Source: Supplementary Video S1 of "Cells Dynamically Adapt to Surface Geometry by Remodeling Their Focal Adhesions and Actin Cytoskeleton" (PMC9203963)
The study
The authors grow tenocytes (tendon cells), mesenchymal stem cells and other cells on flat, topographical or adhesively patterned surfaces, and examine cell shape, the actin cytoskeleton and focal adhesions.

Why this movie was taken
It is the flat-surface control for live imaging of actin. Primary rat tenocytes were left to adhere to flat polystyrene for 2 h; the medium was then replaced with medium containing 100 nM SiR-actin, a live F-actin probe (purple), and verapamil. Single panel, Leica DMI8 microscope, 37°C, 5% CO2. One image every 10 min for 40 h (241 frames). No clock or scale bar is visible in the supplied frames.

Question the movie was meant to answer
How do cell shape, actin organization and movement behave over time in tenocytes on a surface without topography?

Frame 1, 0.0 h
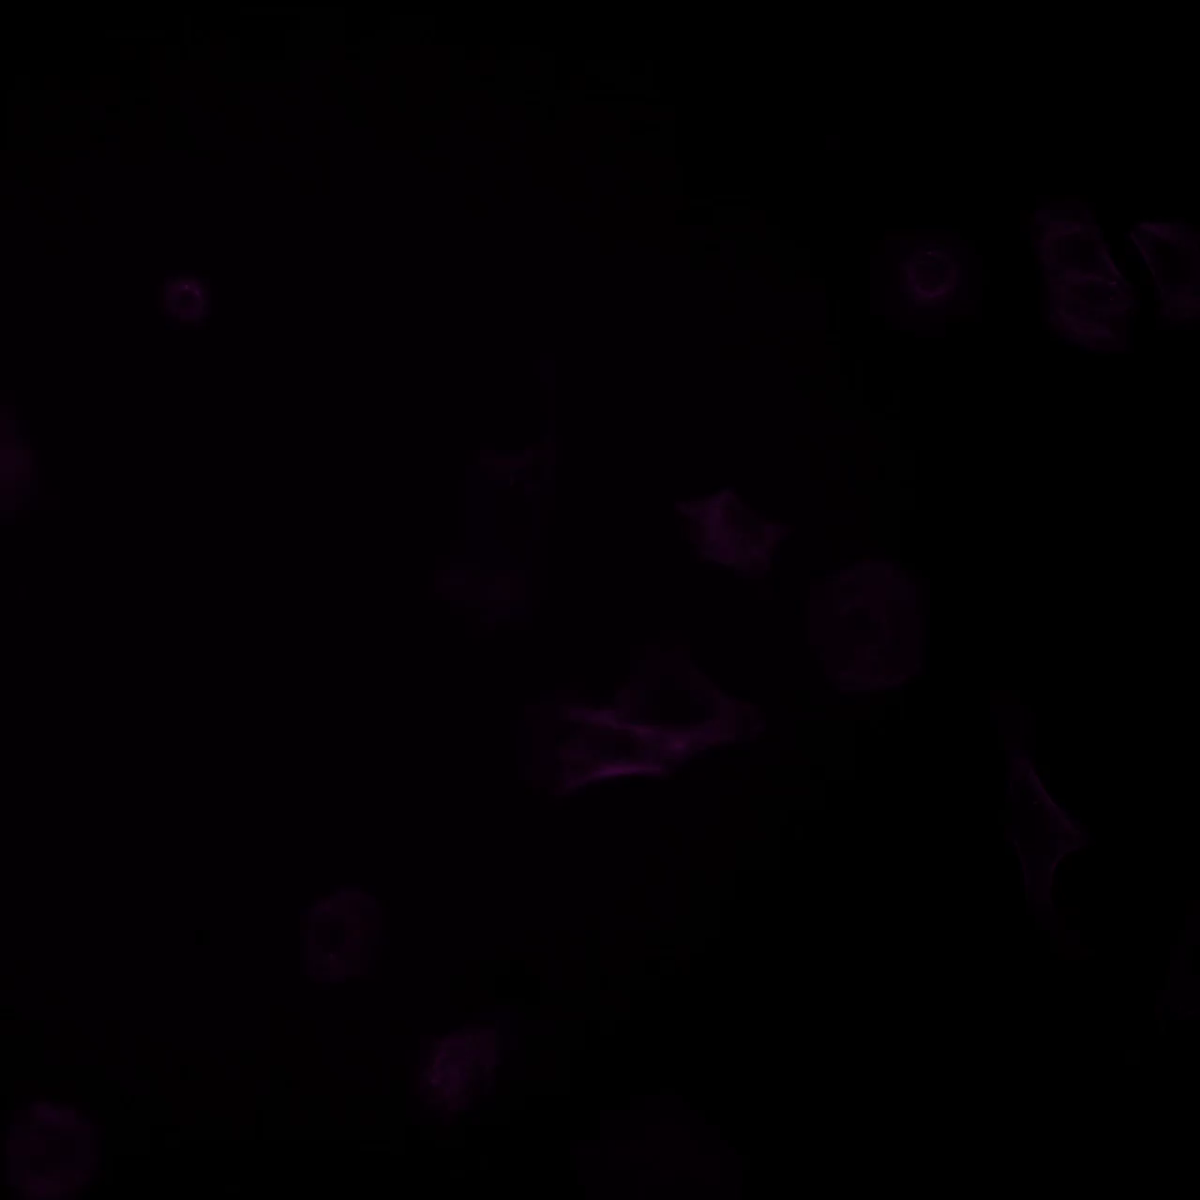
Tenocytes are the fibroblast-like cells that build and maintain tendon collagen, and in the tissue they lie stretched between aligned fibres. On flat polystyrene that guidance is gone, so each cell must set its own shape. Integrins grip adsorbed proteins, branched actin pushes the edge outward, and myosin II pulls actin into stress fibres anchored at focal adhesions. The experiment asks what shape, actin order and movement result when the surface offers no direction.

About two hours after seeding, the cells are caught at different stages of spreading. Some are still compact and round, with F-actin in a ring, probably cortical or around the nucleus. Others have spread into discs with diffuse actin and no clear axis, which suggests near-equal protrusion all round. A few have already polarized: one is a narrow spindle with actin along its concave edges, as expected of a contractile cell held at its tips, and a neighbouring cell or touching pair carries thick actin bundles. Long axes share no obvious direction, and most cells are well separated.

The very weak signal probably means SiR-actin is still entering; verapamil slows its export by efflux pumps. Early brightening therefore cannot be read simply as actin assembly.

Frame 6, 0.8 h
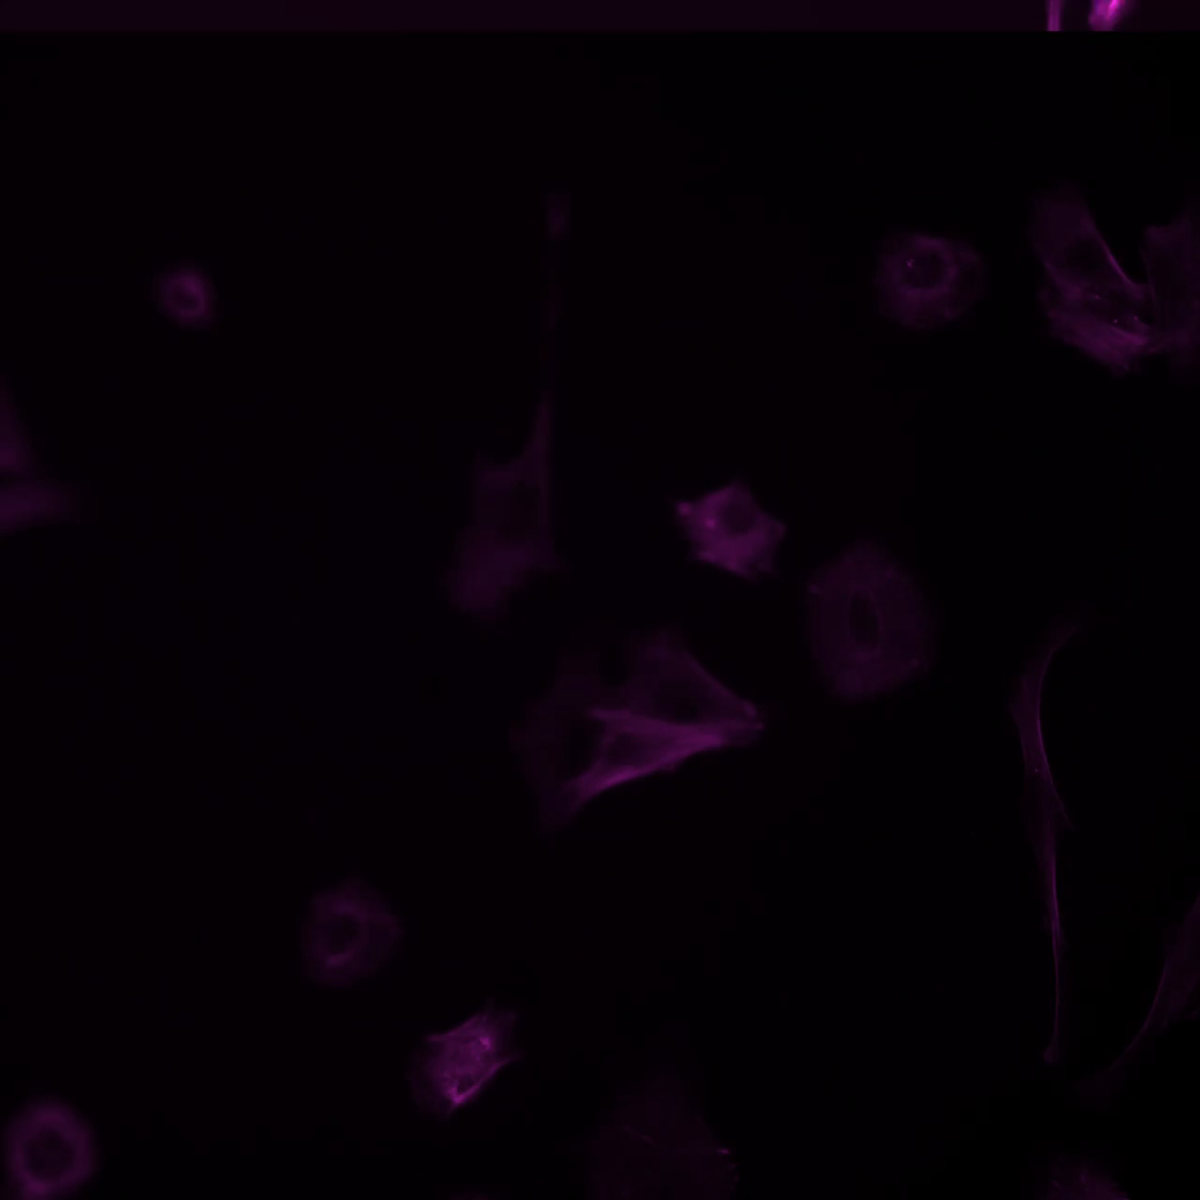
Several tenocytes are elongating, although the flat surface gives them no axis to follow. The narrow spindle lengthens by about two thirds as both ends advance, and it thins as it does so. Actin remains along its edges, consistent with adhesive tips resisting contraction. Another cell steadily extends a slender process while its body stays almost in place. The process ends in a slightly widened tip, probably a small protrusive zone that adheres and draws the process out. These cells have different long axes, so each probably amplifies its own asymmetry.

The round and disc-shaped cells polarize little. The large disc spreads slightly, and F-actin now outlines a dark oval at its centre, favouring a ring around the nucleus in this cell. The touching pair widens its lamella opposite the tip where its thick bundles converge, suggesting contraction and protrusion at opposite ends.

Nearly every cell brightens, as continuing SiR-actin uptake would predict; the shape changes are firmer evidence of remodelling.

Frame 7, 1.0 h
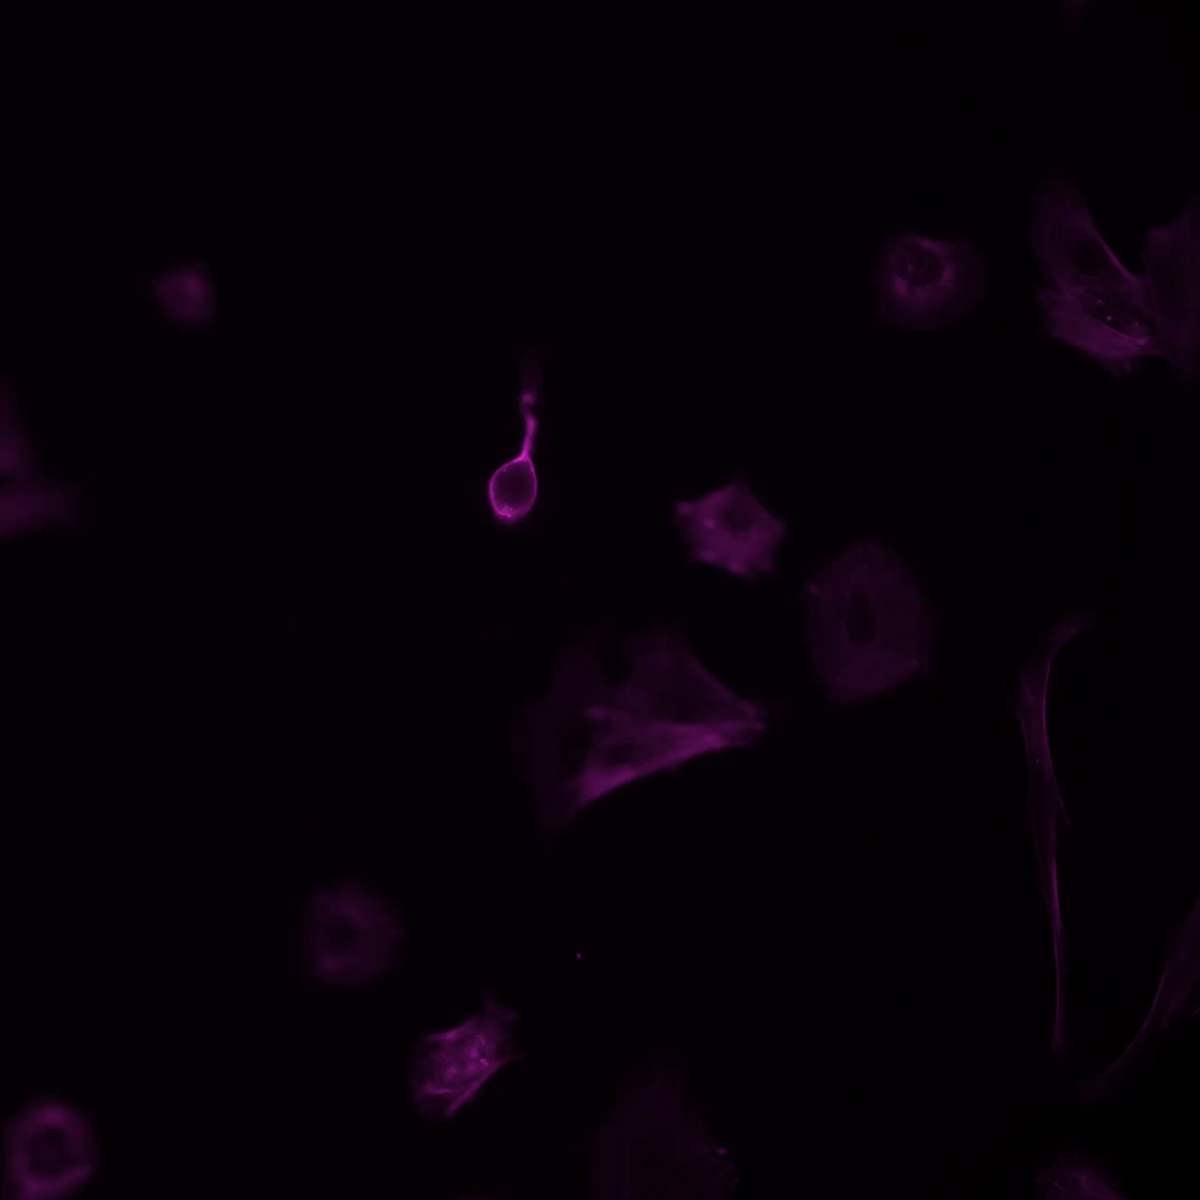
The tenocyte that had been extending a slender process abruptly gives up its spread shape and contracts. Within one 10-minute interval its broad, flat body collapses into a small teardrop at the base of the process, and the process itself shortens and thickens into a beaded stalk. The body's opposite edge pulls in most. Polarity gained by outgrowth is therefore reversible, but loss from both ends at once looks more like whole-cell rounding than failure of one weak tip.

F-actin now forms a bright, continuous rim around a dark interior, as expected when myosin-driven tension rounds a cell and actin shifts to its cortex. Only this cell brightens so sharply, so probe uptake cannot explain it, although rounding also stacks cortex along the light path and a focus shift may sharpen the rim. Mitotic rounding fits this speed well, because cells entering mitosis dismantle adhesions and round up. Simple detachment can look alike, since partial loss of adhesion also rounds cells outside mitosis [PMC10165398], and early death is possible. Division, respreading or blebbing would separate them.

Neighbouring cells, including the spindle, largely keep their shapes, so the collapse is cell-specific.

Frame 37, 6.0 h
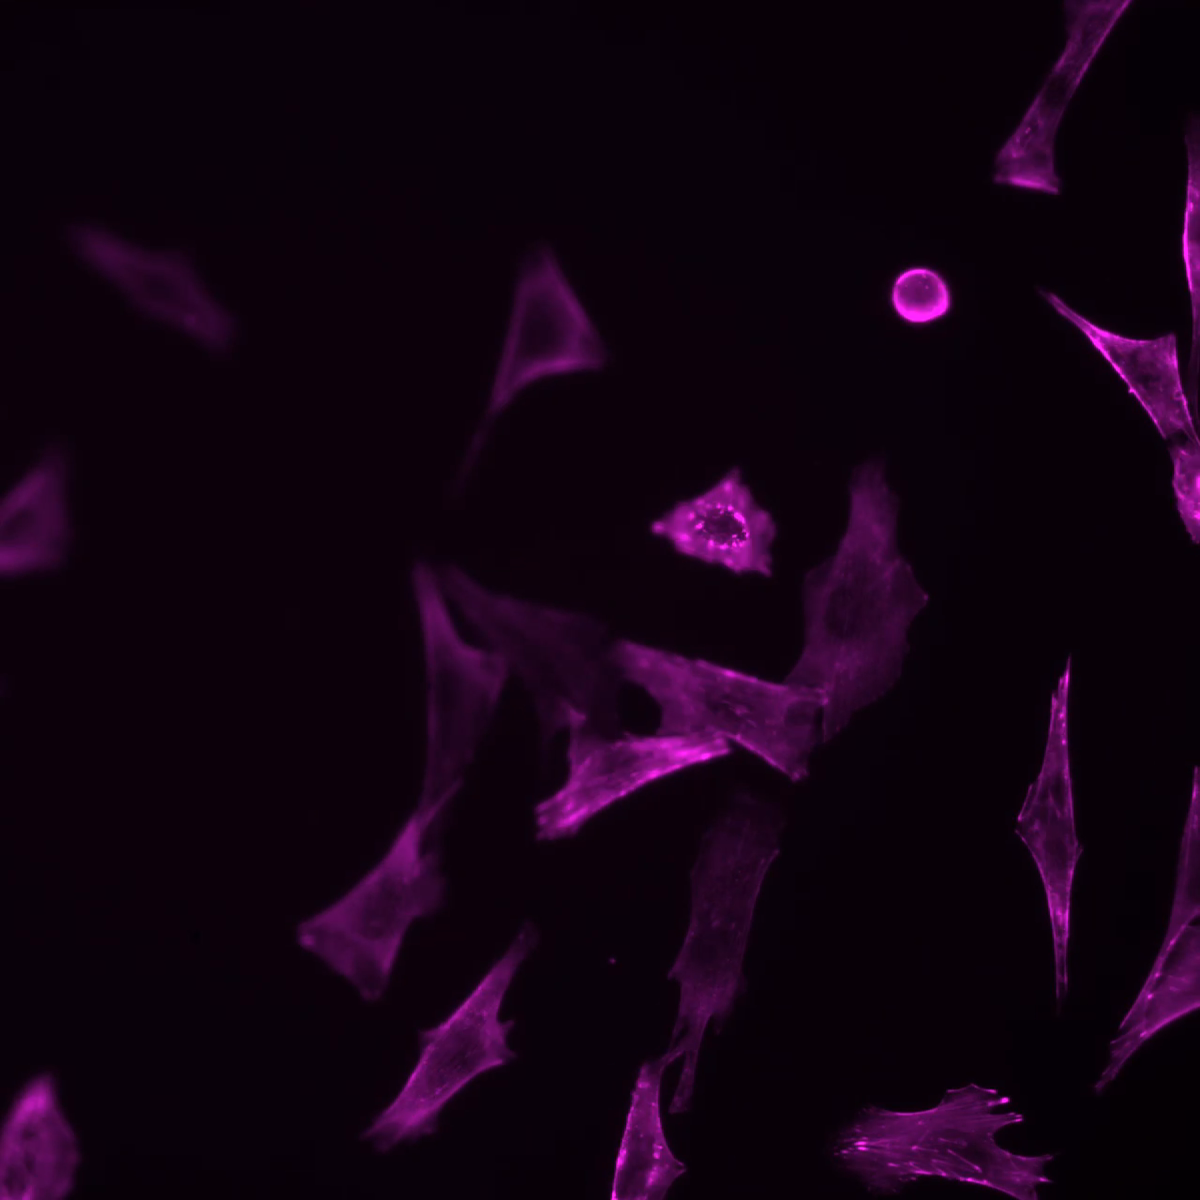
The collapsed tenocyte was entering mitosis: it is two-lobed by 1.3 h, and by 2.3 h both daughters have moved apart and put out processes. Mitotic cells normally dismantle most adhesions and stiffen their cortex, so its process was lost to the cell cycle.

Most round and disc-shaped cells have now broken symmetry into spindles or tapered polygons, at different times and along different axes. The large disc slowly extends a broad process, while a compact cell elongates mainly after 4.3 h. Parallel actin bundles in several cells suggest that contractility and adhesion are reinforcing self-chosen axes. Length is not fixed, since the early spindle shortens by about a fifth, mostly by 2.7 h.

One small cell stays unpolarized and gathers bright puncta around its nucleus, possibly actin clusters or probe in endosomes; in other cells SiR-actin with verapamil can itself aggregate and stress the cell [PMC12684325]. Another, spread until 5.7 h, contracts by 5.8 h and is a bright-rimmed sphere at 6.0 h, probably mitotic, though detachment remains possible. General brightening still partly reflects probe uptake.

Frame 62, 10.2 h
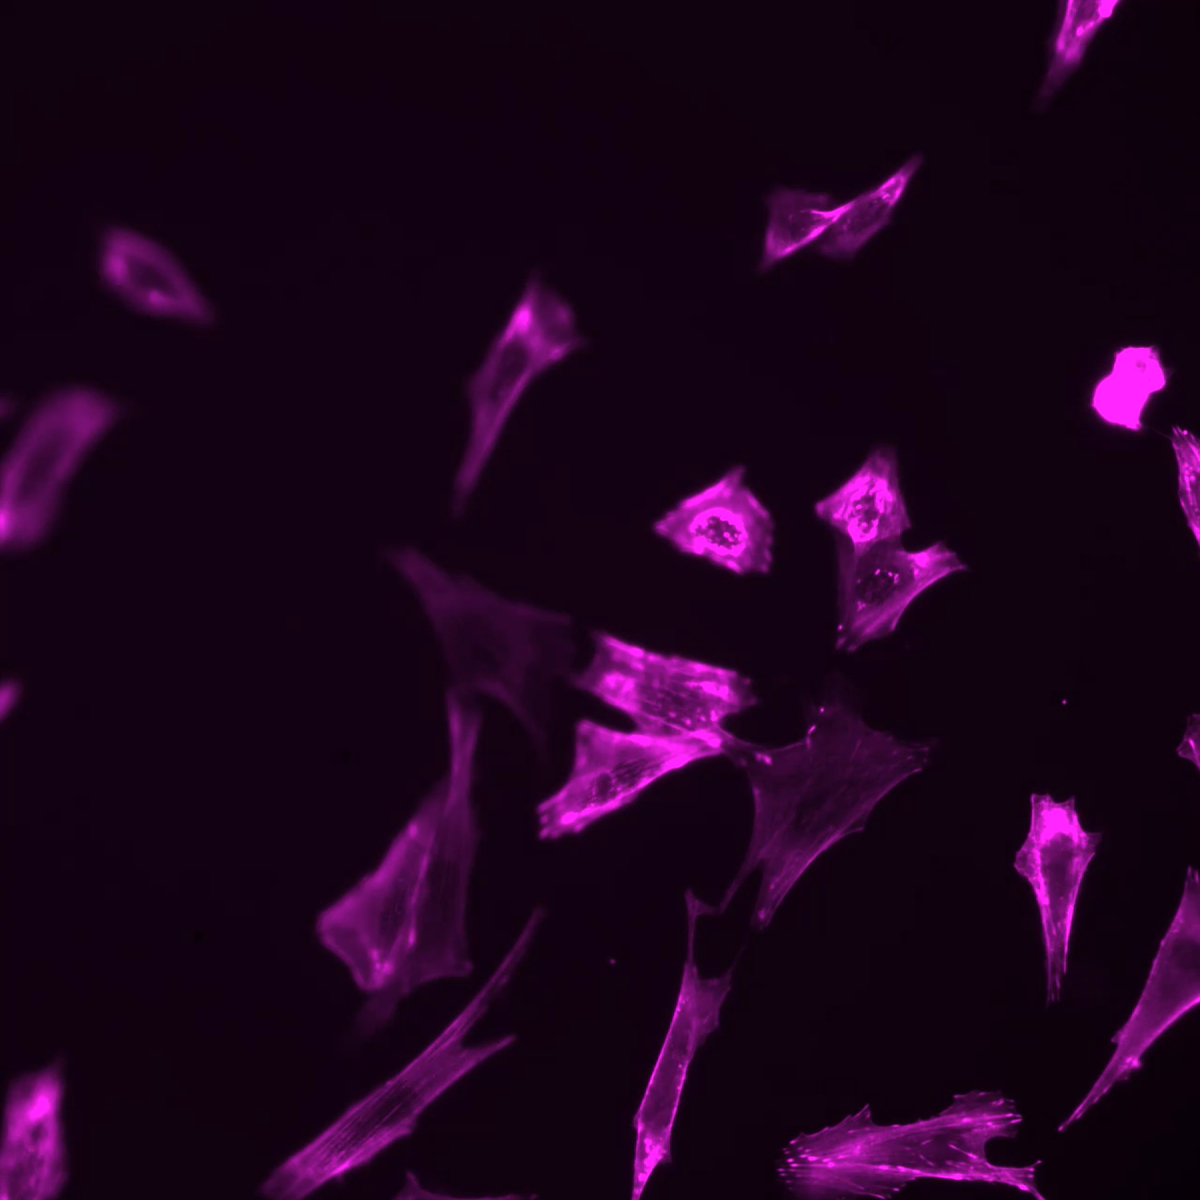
Division keeps resetting tenocyte shape while other cells maintain or rebuild polarity. The sphere was mitotic: it is two-lobed by 6.2 h, and the daughters then spread and taper. The broad, pale neighbour of the unpolarized cell rounds up between 7.7 and 8.0 h and yields two cells; one is already flattening at 8.8 h while its sister is still round. Both daughters carry perinuclear puncta, so this pattern is not unique to the unpolarized cell, which stays put. At upper right, a spindle and a cell lying against its lower end, each with its own dark, nucleus-sized oval at 9.2 to 9.5 h, contract together into one saturated, lobed mass by 9.8 h. Its lobes therefore probably represent two neighbours and need not mean division; shared loss of anchorage would explain the joint collapse.

A spindle in the lower field lengthens by nearly half and fills with parallel actin bundles, consistent with tension reinforcing its axis. The early spindle, in contrast, abruptly withdraws one tip after 9.5 h while the opposite tip holds; actin concentrates at the blunted end, probably through local adhesion failure and contraction. Another pale cell broadens toward the space left by the dividing neighbour. The upper cell of the touching pair snaps back from its edge by 9.8 h, leaving bright puncta behind, as when contraction tears a strong contact.

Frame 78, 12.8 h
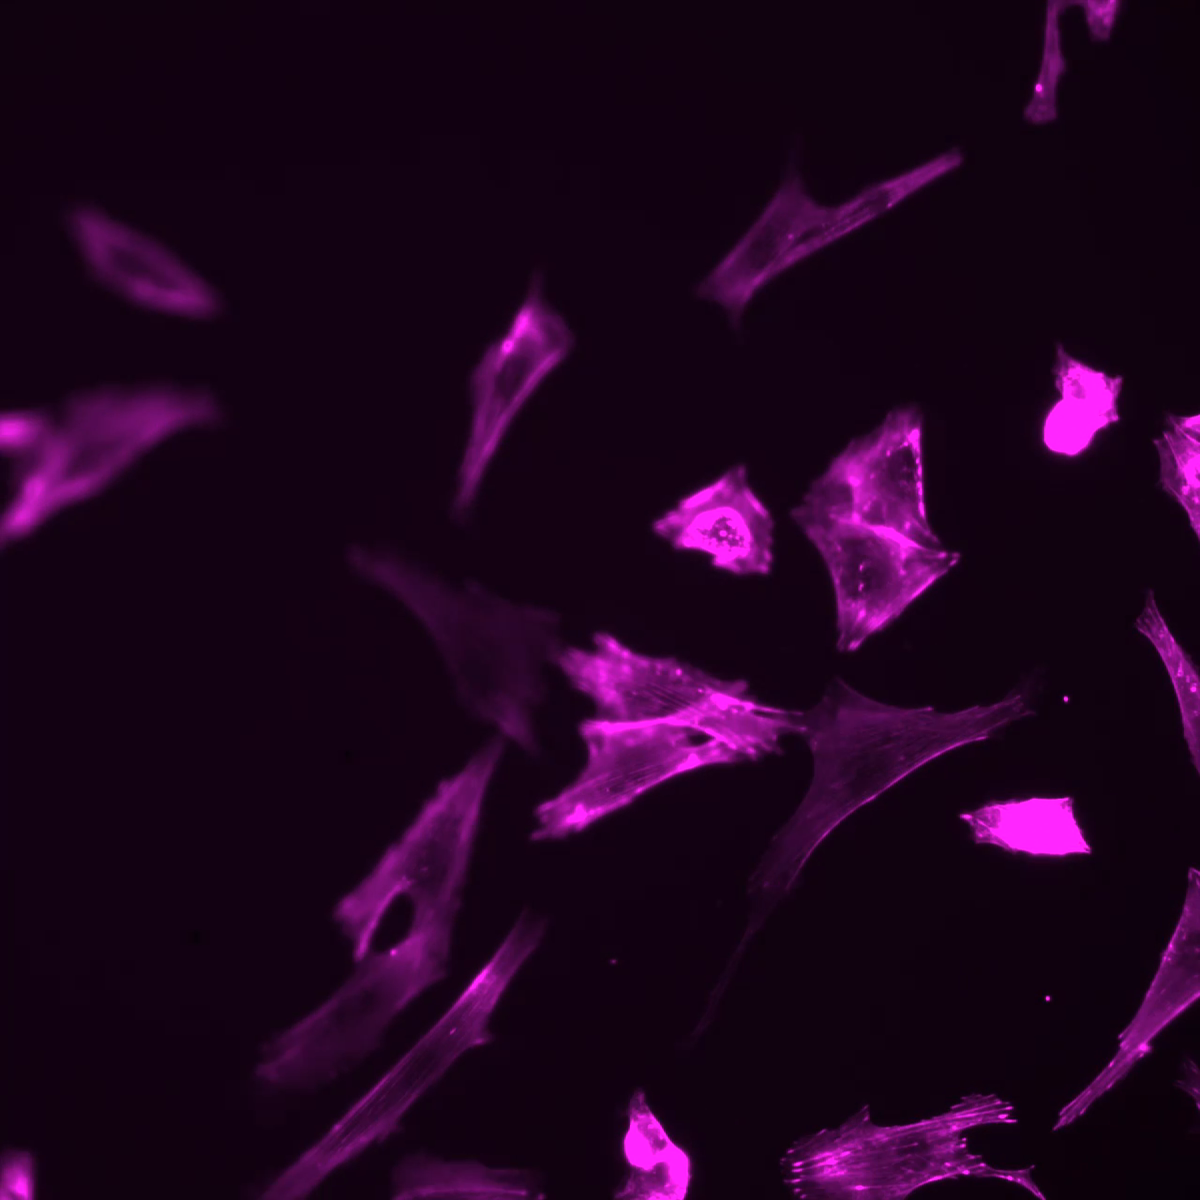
Tenocytes on the flat surface rebuild polarity along new axes instead of keeping old ones. The early spindle loses its remaining long tip between 10.7 and 10.8 h and contracts into a bright polygon. It keeps pointed corners, so some adhesions probably persist, and by 12.8 h it has lengthened again, roughly perpendicular to its former axis and without dividing. Adhesion failure followed by a new protrusion fits best.

A narrow spindle below the pale cell rounds up by 11.3 h, keeping a thin tail, and is two-lobed by 12.0 h, so it probably divided. The saturated mass formed from two overlapping cells stays dumbbell-shaped until one lobe flattens into an angular, spread cell by 12.8 h. That cell is alive and regaining adhesion, while its partner remains a sphere; no new division is needed to explain the pair.

The pale cell advances a bundle-lined process away from its neighbours and leaves a long, thin tail, suggesting migration with slow rear release. The upper of the sisters with perinuclear puncta spreads to one side while its puncta shift to the opposite edge, probably with the nucleus. The unpolarized cell still holds its shape, so its perinuclear accumulation accompanies stasis but need not cause it.

